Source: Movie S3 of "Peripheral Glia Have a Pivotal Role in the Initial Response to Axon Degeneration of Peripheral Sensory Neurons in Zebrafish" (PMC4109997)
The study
The authors express a bacterial nitroreductase fused to mCherry (Ntr) in some sensory neurons of cranial nerves V, VII, IX and X. The prodrug metronidazole (Met), added to the water, is converted by the enzyme into toxic products inside those neurons. They then examine how other cells respond in the living larva.

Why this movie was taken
To follow neutrophils over time, since stained fixed larvae give only snapshots. The larva is mpx:gfp;Ntr, 4 days post fertilization, in 10 mM Met; a companion movie shows an untreated larva. Green is GFP driven by the myeloperoxidase promoter, a neutrophil marker; the mCherry neurons are not shown in this green view. Single panel, anterior left, dorsal top. In the paper's figures of this region the eye and otic vesicle are outlined; nothing is labelled here. One image every 30 s for 30 min, taken 1.5 h after Met was added; the file has more frames than this implies, so images are probably repeated. No clock or scale bar.

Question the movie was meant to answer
How do neutrophils move in this region during this period of Met treatment, in which directions and how fast?

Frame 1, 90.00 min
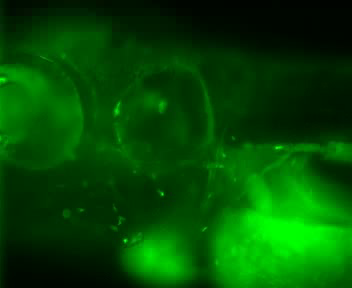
Neutrophils are the fast-moving patrol cells of the larval innate immune system. They crawl by pushing out an actin-rich front and contracting the rear, and in other zebrafish work they steer along chemokine and hydrogen peroxide gradients toward wounds or infection. Here the possible stimulus is internal: sensory neurons of cranial nerves V, VII, IX and X that carry Ntr convert Met into toxic products. These nerves supply the head skin and pharyngeal arches, so damage could release signals along a wide, branching territory rather than from one wound. The movie tests whether neutrophils travel toward such sites, wander without bias, or stay put.

At 1.5 h in Met, small mpx:GFP-bright cells, probably neutrophils, are scattered through the tissue between eye and yolk. Several lie ventral to the otic vesicle, in the arch region, and others line its anterior margin or sit just behind it, one along a strand running toward the trunk. Some are elongated or irregular, as crawling cells would be, while others are compact. The broad glow of the yolk, and of the probable heart region, is likely mostly autofluorescence or out-of-focus light and could hide cells. With the neurons unseen and only one time point, neither recruitment nor direction can be judged yet.

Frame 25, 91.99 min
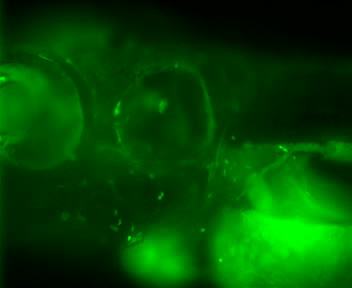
The neutrophils are already motile, but over these two minutes they mostly reshape and reposition locally rather than stream toward a shared target. The cell on the strand toward the trunk swings from lying along it to an oblique, stretched posture, shifting less than about a body length. In the arch region, the cell below the otic vesicle changes from a tapered to a lobed outline, and another nearer the yolk becomes compact. A bright spot over the yolk shifts by about a twentieth of the otic vesicle's length as it brightens, so it is probably a cell too. Near the probable heart region, bright cells rearrange. The eye and otic vesicle hold still, so these changes belong to the cells, probably reflecting actin protrusions being extended and withdrawn as they probe the tissue.

Two cells behind the vesicle step ventrally by less than a tenth of its length, and one creeps down the dorsal-posterior eye margin about as far, while the bright spots along the anterior otic margin stay put. The anterior arch cells fade, probably through focus. Different cells shift differently, giving no evidence yet of shared chemotaxis, although two minutes is too short to exclude it.

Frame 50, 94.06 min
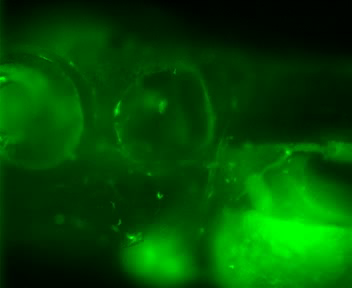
Neutrophils now differ clearly in mode: at least one crawls in a burst while others probe or pause. The bright spot over the yolk behaves like a cell, advancing toward the trunk and slightly ventrally by a few of its own widths, about a seventh of the otic vesicle's length.

The neutrophil on the strand toward the trunk slides less than a body length to the fork, shortens from its stretched posture, and then largely stops, perhaps because the rear has retracted while it tests both branches. Behind the otic vesicle, a small cell keeps stepping ventrally, almost a tenth of the vesicle's length. Below the vesicle, another reshapes in place, a faint arch cell creeps toward the mouth, and the anterior otic spots stay put.

Headings therefore diverge, which fits independent patrolling better than shared attraction to one site, though scattered local cues from the unseen nerves remain possible.

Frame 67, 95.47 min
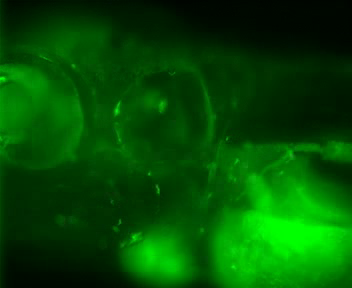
Neutrophils keep polarizing, each along its own axis, and still show no common heading. Below the otic vesicle, the lobed cell stretches dorsally into a thin body, its centre shifting only about half its new length, as expected if the front extends before the rear retracts. Behind the vesicle, a rounded cell elongates obliquely toward the back and trunk, advancing about a body length. Near the fork, the neutrophil dims and spreads a little ventrally without choosing a branch, while a fainter cell just below it lengthens and creeps toward the head.

The cell over the yolk nearly halts, so its earlier run was a burst. The anterior otic signals still hold their place.

Alternating runs, pauses and shape changes fit local searching. Adjacent cells heading opposite ways argue against one strong shared gradient here, though the unseen axons could still provide weak local cues.

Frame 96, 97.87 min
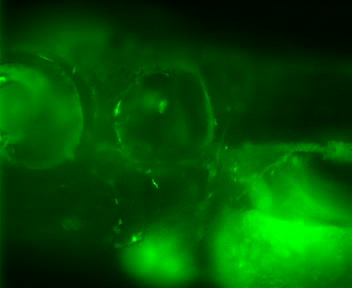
The neutrophils behind the ear are mixing short crawls with stops and turns, still without a shared target. The fork cell leaves the junction without following either branch, rounding up and drifting ventrally and slightly toward the trunk by roughly its own width. Just below it, the fainter cell stretches toward the head, covers about a twelfth of the otic vesicle's length within roughly a minute, then rounds up and stalls beside the strand. This looks like protrusion followed by rear retraction and a pause.

Closer to the vesicle, one neutrophil creeps trunkward, then turns back ventrally and toward the head, while another above it lengthens and descends, so both end on a ventral heading. Over the yolk, the cell that had nearly halted moves on trunkward and then turns dorsally. In the arch region, the stretched cell shifts dorsally and slightly headward, its rear following, supporting the front-first crawling inferred earlier. The anterior otic signals remain in place.

Reversals within minutes favour local searching over a strong, stable attractant, though brief or patchy cues from the unseen axons remain possible.

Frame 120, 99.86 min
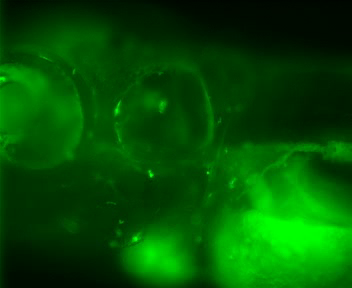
The neutrophils keep crawling by stretching and then gathering up, and two show this cycle well. In the arch region, the thin cell shortens as it moves dorsally and slightly headward, about a tenth of the vesicle's length, ending compact against the ventral otic margin, where it abuts a smaller bright spot that was already sitting there. Behind the vesicle, a neutrophil extends ventrally past another stationary spot; its signal then concentrates at the leading end while the dorsal end withdraws, probably through actomyosin contraction of the rear.

Others take different paths. Over the yolk, the cell that turned dorsally now makes a U-turn, swinging headward by rather more than a tenth of the vesicle's length. A cell on the posterior otic margin edges off it toward the trunk, and a faint arch cell swings into a thin arc pointing toward the mouth. The rounded cell near the fork drifts a little farther ventrally and fades, more likely by leaving focus than by dying. Its fainter neighbour beside the strand can no longer be followed. The anterior otic signals do not move.

With two cells approaching their new positions from opposite directions, local searching still fits better than recruitment to one site, although separate injured axons could be guiding each cell.

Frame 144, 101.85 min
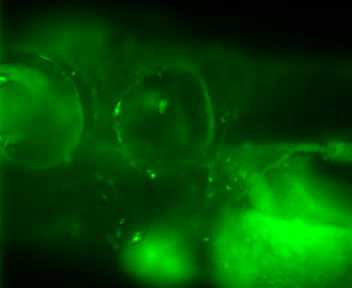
Several neutrophils just behind and below the ear now shift ventrally, the first hint of a locally shared heading. One beneath the posterior otic margin stretches along its path, then gathers its signal at the ventral end, repeating the extend-and-retract cycle over about a sixteenth of the otic vesicle's length. Another nearby moves ventrally and slightly trunkward by roughly a tenth, perhaps 10 µm/min if the vesicle is about 200 µm long; it has kept this heading for about five minutes.

Between ear and yolk, a bright cell that had stopped against a stationary spot pulls away from it ventrally, while a third cell brightens closer to the strand. The patches are therefore separating neighbours, with nothing to suggest fragmentation by death.

Elsewhere headings still differ. Over the yolk, the cell that made a U-turn curves on ventrally. The arc-shaped arch cell shortens and shifts headward and dorsally, while the cell against the ventral otic margin rests beside the smaller spot, so the pair looks two-lobed. The anterior otic signals stay put. A local guidance cue or tissue path could align the ventral movers, but recruitment across the region remains unsupported.

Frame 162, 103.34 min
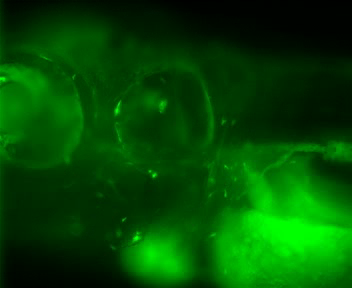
The ventral heading behind the ear holds for several neutrophils but not for all. One beneath the posterior otic margin steps ventrally within the first half minute or so, then mostly stalls and changes shape. A second turns from lying crosswise to a thin dorsoventral body and moves about a fourteenth of the otic vesicle's length ventrally, as expected when a cell repolarizes and extends a new front. Higher up behind the vesicle, a small cell that has sharpened into view descends about as far, coming level with a neighbour that stays put. Beside the yolk, signal from another gathers and then shifts dorsally into a narrow tip, the opposite way.

Farther away, a cell at the anterior yolk edge moves trunkward and slightly dorsally, about a twelfth of the vesicle's length in 1.5 min, and another just below the strand goes the same way a little more slowly. One arch cell keeps edging headward, as it has since about 99 min, while the anterior and ventral otic signals hold position.

Three ventral movers with one dorsal neighbour suggest that a tissue path or local cue biases headings behind the ear without pulling every cell, and nothing yet draws cells in from the wider region.

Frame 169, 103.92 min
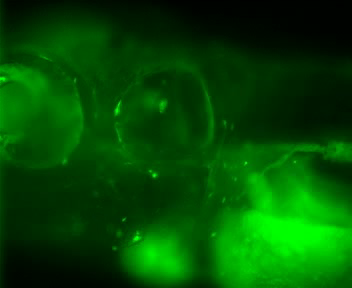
Several neutrophils finish the crawling cycle by gathering in their bodies, each along its own axis. Beside the yolk, the neutrophil that had drawn out a dorsal tip becomes compact at that end, so its ventral rear has probably been pulled forward by actomyosin contraction. The thin dorsoventral cell beneath the ear first keeps its stretched form, then shortens and ends ventrally, about a sixteenth of the otic vesicle's length from where it began. This supports my earlier reading that it was extending a new ventral front. The neutrophil below the strand also rounds up toward its trunkward end, with a smaller displacement.

Behind the otic vesicle, one of two small bright cells descends about a twentieth of the vesicle's length while its partner barely shifts. The anterior otic signals hold still. Fainter spots near the arches dim, more likely from focus than death. Two cells thus continue ventrally past one that has gone dorsally, so coordinated recruitment remains unsupported, although this step contains only two new images.

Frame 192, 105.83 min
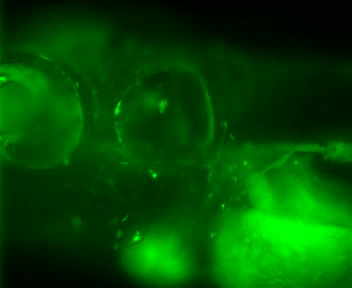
Two neutrophils behind the ear keep crawling ventrally while most of their neighbours stay put. Behind the otic vesicle, one of the paired small cells stretches out and descends about a ninth of the vesicle's length, slowing in the last half minute; its partner barely moves. It has kept this heading for over four minutes. Nearer the yolk, an elongated neutrophil steps ventrally about half as far, mostly within the first minute, rounds up and slows, probably as its rear retracts. It is the cell that pulled away from the stationary spot between ear and yolk, and since about 98 min it has come roughly a third of a vesicle length, with one halt, so its heading outlasts single extend-and-retract cycles.

Others reshape without travelling: the cell toward the fork becomes irregular, and an arch cell draws out into a thin curve, probably extending a new process. The anterior and ventral otic signals hold position.

Two sustained ventral runs favour a local cue or tissue path behind the ear, but stationary neighbours argue against a strong attractant across the region.

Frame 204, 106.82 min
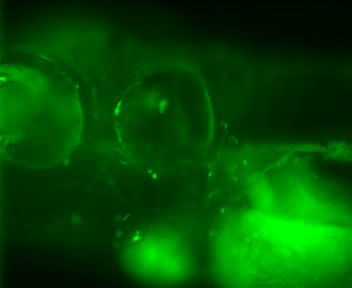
Neutrophils spend this minute mostly probing, turning and pausing, with little net travel. Behind the otic vesicle, the small cell that had been descending keeps its ventral heading, now slightly trunkward, but advances only about a twentieth of the vesicle's length. It lengthens and then bends into a hook, probably because its front is turning or following a curved path while the rear lags. Its partner stays put but begins to extend a short process toward it. Beside the yolk, the neutrophil that had rounded up and slowed takes one similarly short ventral step between two images, then slows again, so it has paused rather than arrested.

The thin arch cell bends in place as a blurred neighbour drifts up beside it, and the anterior and ventral otic signals do not move. The cell below the strand dims abruptly, along with a spot at the yolk edge, which fits a small focal shift better than death.

Two cells have now kept ventral headings for more than five minutes, so a local cue or tissue path gains support, but there is still no recruitment across the region.

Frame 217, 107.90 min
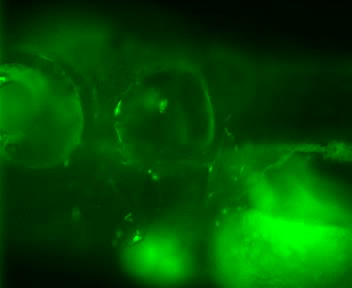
Neutrophils just behind the ear keep crawling ventrally, now including one that had been still. The upper partner of the small pair on the posterior otic margin first stretches into a thin process that reaches its neighbour, then its signal lies lower and trunkward by roughly a twelfth of the vesicle's length. A small spot beyond it is probably the hooked cell, farther along the same path, although the thin link leaves their identities uncertain. Closer to the fork, another neutrophil that had gone dorsally before now lengthens obliquely and turns ventrally by a similar distance, probably front first.

Elsewhere, the blurred neighbour of the thin arch cell merges with its outline, and two branches then show, so they are more likely two overlapping cells than one cell with two fronts. Beside the yolk, the slow ventral mover remains while a cell from the anterior yolk edge climbs dorsally toward it by about an eighth of the vesicle's length. The anterior otic signals stay put.

Neighbours following one another hint at a shared tissue path or local cue, yet the climbing cell goes the other way along it, so this is not regional recruitment.

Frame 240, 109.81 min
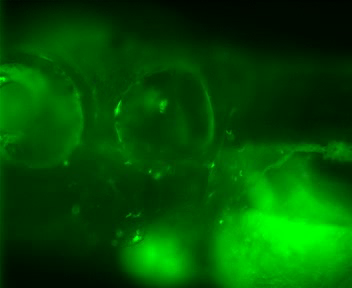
Neutrophils are now mostly repolarizing, and their headings diverge again. In the arches, the forked outline stretches trunkward into a thin zigzag about twice its earlier length: one end stays where the original cell lay and the other moves away, as expected if the cell that joined it has slipped past and is leaving on the far side.

Behind the ear, the cell that had stretched toward a neighbour folds into a small fork, with almost no further ventral travel. The oblique cell nearer the fork of the strand still descends, about a seventeenth of the vesicle's length, and curls into a hook. The small cell that had led the ventral descent behind the ear turns trunkward at the level of the strand, while one at the posteroventral otic margin lengthens, then gathers slightly dorsally.

A cell at the anterior yolk edge edges trunkward and brightens. At the ventral otic margin, the larger of the two resident spots starts to creep trunkward, and a faint third spot flashes up and fades, perhaps through focus. The anterior otic signals stay put. Ventral travel behind the ear therefore slows and scatters for now: a local path remains possible, but shared recruitment is unsupported.

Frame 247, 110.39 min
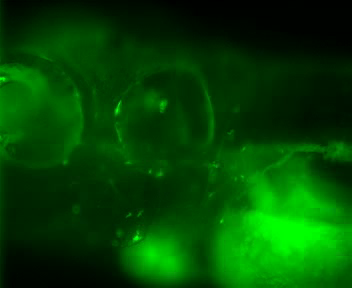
Neutrophils mostly end the extension phase of their crawl by gathering in their bodies, so they reshape more than they travel. The hooked cell nearest the fork collapses into a compact spot by the first new image, its signal ending ventrally by about a twentieth of the otic vesicle's length. It then dims and slows, probably because its rear has caught up. Just dorsal to it, the cell that had turned trunkward rounds up at its trunkward, slightly dorsal end, so these neighbours finish on different headings.

The neutrophil at the posteroventral otic margin does the reverse, stretching trunkward and becoming irregular, as if pushing out protrusions. The anterior otic signals stay put.

The arch zigzag separates into two short bodies of similar brightness that stay apart, confirming that two neighbours had overlapped there. Local searching still fits most of the region.

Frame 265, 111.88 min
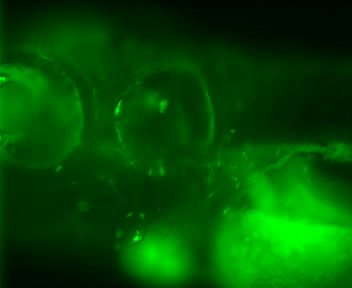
Neutrophils go back to extending, and those that travel take opposite headings. At the anterior yolk edge, the compact neutrophil first stretches into a thin dorsoventral body, then gathers its signal at the dorsal, trunkward end, about a tenth of the otic vesicle's length from its start. This is probably front protrusion followed by actomyosin contraction of the rear. Toward the fork, the long-tracked cell from behind the ear resumes its descent, drawing out ventrally into a thin process, and one of a close pair drops ventrally and headward while its partner, a spot that has not moved all movie, stays put.

At the ventral eye margin, a neutrophil that had rested for about seven minutes departs ventrally and toward the mouth, moving in each of the last two images and covering almost a tenth of the vesicle's length. The larger ventral otic cell finishes a short trunkward creep along the margin and lengthens dorsoventrally, so it was paused, not fixed.

The anterior otic signals remain still. Dorsal and ventral movers side by side again favour local searching over a shared attractant, without excluding patchy axonal cues.

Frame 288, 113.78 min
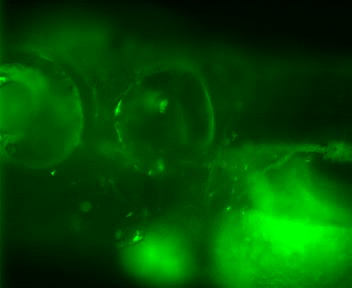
Neutrophils that had extended new fronts now move their bodies after them, confirming several headings but not aligning them. Near the fork, the cell that drew out ventrally descends evenly through each 30 s image, roughly an eighth of the otic vesicle's length in 1.5 min, about 16 µm/min if the vesicle is about 200 µm long. At the anterior yolk edge, its neighbour does the opposite, shortening dorsally and trunkward into a compact spot and stopping. Both fit actomyosin contraction behind an anchored front.

The eye-margin cell creeps on ventrally and toward the mouth, about a fourteenth of the vesicle's length, so its departure is sustained migration. Below the strand, another neutrophil moves dorsally early, then turns crosswise. At the ventral otic margin, the larger cell shifts dorsally. Behind the ear, a compact cell becomes irregular as it edges ventrally, probably extending competing protrusions.

A new spot at the yolk edge and a fading arch cell may reflect focus. The anterior otic signals hold still. Opposed headings side by side remain unlike recruitment to one shared site.

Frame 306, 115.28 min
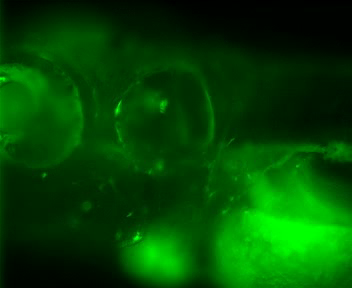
Neutrophils combine persistent crawls with abrupt reversals. The cell that left the ventral eye margin stretches along its path and then shortens at the leading end, moving about a tenth of the otic vesicle's length toward the mouth, a heading it has kept for over three minutes. Near the fork, the long-tracked neutrophil takes further even ventral steps, drifting slightly trunkward, while its close neighbour stays put. Since about 101 min it has come about two thirds of a vesicle length from behind the ear, the most persistent migration so far.

Two others turn back. Below the strand, the cell that had gone dorsally and turned crosswise now slides headward and ventrally about a tenth of the vesicle's length, ending compact. At the anterior yolk edge, the neutrophil that had stopped dorsally extends obliquely in the opposite direction, so it has probably repolarized. Behind the ear, the irregular cell becomes a thin body, probably resolving competing protrusions.

Most movers share a ventral component, but two have just reversed and the mouthward cell is far away, so a common target remains unsupported. The anterior otic signals have stayed fixed for 25 minutes; they may not be neutrophils at all.

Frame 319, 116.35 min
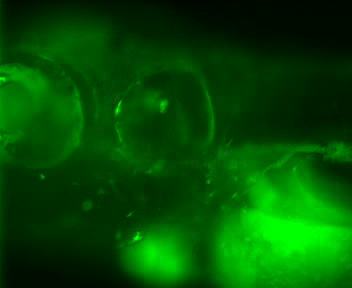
Neutrophils mostly take short steps this minute, and the ventral component many shared last time breaks up again. The mouthward cell below the eye keeps its heading but slows sharply, covering only about a thirtieth of the otic vesicle's length while staying compact, perhaps between protrusions. Below the strand, the cell that had reversed continues headward and ventrally, about a sixteenth, and lengthens dorsoventrally, so its turn was a real repolarization.

Between ear and yolk, one neutrophil moves dorsally and trunkward as it elongates, whereas its ventral neighbour briefly becomes two-lobed, shifts slightly dorsally and headward, then dims. Nearer the fork, the long-travelled ventral crawler edges on, blurs and stops at the edge of the yolk glow. A bright spot appears beneath the posterior otic margin; it may be a cell that moved dorsally or one entering focus. The thin cell behind the ear stays stretched as it edges ventrally.

Even the steadiest crawlers thus pause, and close neighbours still diverge, so no shared stopping place is evident; patchy axonal cues remain untested.

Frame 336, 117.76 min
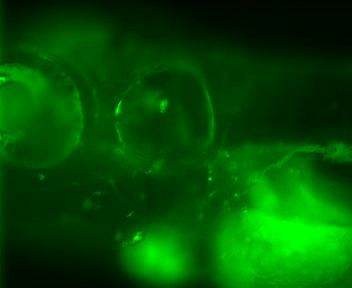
Behind the ear, one neutrophil finally completes its crawl, while the mouthward migrant stops. The cell that had stayed stretched behind the otic vesicle shifts its signal ventrally, mostly between two successive 30 s images, by rather less than a tenth of the vesicle's length. It ends as a short, curved body with little further travel. This fits a rear drawn forward by actomyosin contraction, so the earlier long, thin shape was probably an extended front waiting for its rear. It also follows the ventral route that other cells behind the ear have taken.

The mouthward cell below the eye now barely moves, so its slowing has become a pause. Beneath the posterior otic margin, a neutrophil lengthens and brightens, then rounds up slightly dorsally and trunkward, opposite to its neighbour. The cell below the strand halts and becomes dim and two-lobed, perhaps testing two fronts. New faint spots in the arches and at the yolk edge may be cells entering focus.

Ventral traffic behind the ear continues alongside pauses and opposed short steps; no shared destination appears.

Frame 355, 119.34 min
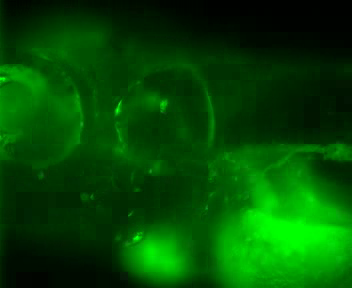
Over this last stretch, neutrophils keep making short steps on separate headings, so the half hour closes without visible recruitment. Between ear and yolk, one neutrophil slides trunkward, step by step, by just under a tenth of the otic vesicle's length, then dims. Nearer the head, the lower of two neighbours lengthens dorsoventrally and shifts slightly dorsally and trunkward, probably extending a front, while the upper one holds its place. In the arches, an elongated cell becomes a short body a little ventral and headward, as if gathering in its rear, and a second below it crawls headward and dorsally by about a tenth. The mouthward cell below the eye remains paused.

Coarser video now breaks up faint cells, so scattered specks and dimming behind the ear cannot be read as fragmentation or death.

Across the movie, cells advance by repeated small steps with pauses and some reversals, yet several behind the ear have kept a ventral heading for many minutes. A guided tissue path with local searching fits this better than undirected wandering alone. Whether injured axons contribute stays open, because the axons are unseen here and the untreated larva must provide the baseline.

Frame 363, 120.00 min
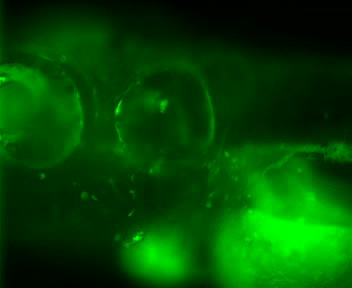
Neutrophils end the movie still alternating extension with gathering in, and with no common heading. Below the posterior otic margin, the lower of the two neighbours that had lengthened becomes rounded, its signal lying dorsally and slightly trunkward by rather less than a twentieth of the otic vesicle's length; its rear has probably been pulled toward the new front, while the upper cell stays put. In the arches, one neutrophil turns from a crosswise smear to an irregular dorsoventral body slightly headward, and another, farther forward, thins to a short curved process with little travel. The mouthward cell remains paused.

These changes belong to a single new 30 s image and give no finer timing. Faint cells behind the ear and in the arches also reappear as the video sharpens, supporting the view that their dimming was not death.

Ventral movement along a path behind the ear, with individual searching elsewhere, remains the best reading of this half hour, but only comparison with the untreated larva can show whether Met altered it.

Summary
Neutrophils crawl by extending an actin-rich front and contracting the rear, and in other work they steer toward damage signals. Here many kept moving from 90 to 120 min after Met was added, by stretching, gathering in, pausing and turning. The clearest pattern was a ventral route behind the ear: from about 95 to 117 min, five neutrophils moved ventrally there for seven minutes or more, covering from almost a third to about two thirds of an otic vesicle length. Others went the opposite way: one climbed dorsally and trunkward from the anterior yolk edge, and one of the ventral movers had first gone dorsally. An arch cell reached the ventral otic margin by 99 min, rested beside a stationary spot, and crept on after 108 min. Another arch cell went headward and dorsally for about seven minutes. One left the ventral eye margin at 111 min, crawled toward the mouth and paused from about 115.5 min. A cell over the yolk made a U-turn near 99 min. No growing cluster formed. Some cells probably left focus, and some stationary bright spots may not be neutrophils.

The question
Largely answered for direction; roughly for speed. Behind the ear, moves over two minutes were predominantly ventral, about four times as often as dorsal, most strongly from 98 to 105 min; in the arches headings were mixed. Moving cells typically covered about 0.06 of the vesicle length per minute, up to about 0.1, perhaps 10–20 µm/min if the vesicle is about 200 µm long, and pauses lowered net speed. There is no scale bar, and new images come only every 30 s. In the untreated larva, neutrophils also moved ventrally behind the ear, so the route itself need not reflect Met, but long displacements were rarer (about 5% of four-minute track segments against 13–24% here). That is one larva each, imaged at different times and brightness, so increased motility under Met is suggested, not shown. Related work from the same laboratory found sensory neurons beginning to die and distal axons altering by 2 h of Met (PMC4749159), so any injury signal was probably just starting. The axons are unseen, so attraction to them is untested.

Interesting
1. Several neutrophils followed similar ventral routes behind the ear, one for two thirds of a vesicle length in about 15 min. They may share a tissue plane, vessel or nerve. Confidence is high for the movement and low for the guide, and the untreated larva argues for normal anatomy. Labelled vessels and nerves, with heading statistics over several larvae, would separate these.

2. Neutrophils travelled farther here than in the untreated larva, without gathering. Injury might raise motility without giving a common target. Confidence is low with one larva each. Several matched larvae, including Ntr-negative larvae in Met, imaged at the same time and focus, would test it.

3. The eye-margin cell crept, rested about seven minutes, then crawled almost a third of a vesicle length mouthward and paused. Resting neutrophils may switch into persistent crawling. Confidence is fairly high for the movement and low for the trigger, since neutrophils in uninjured larval heads also move randomly and reverse (PMC5897731). Comparing switching rates in those control larvae, with actin imaged, would test it.

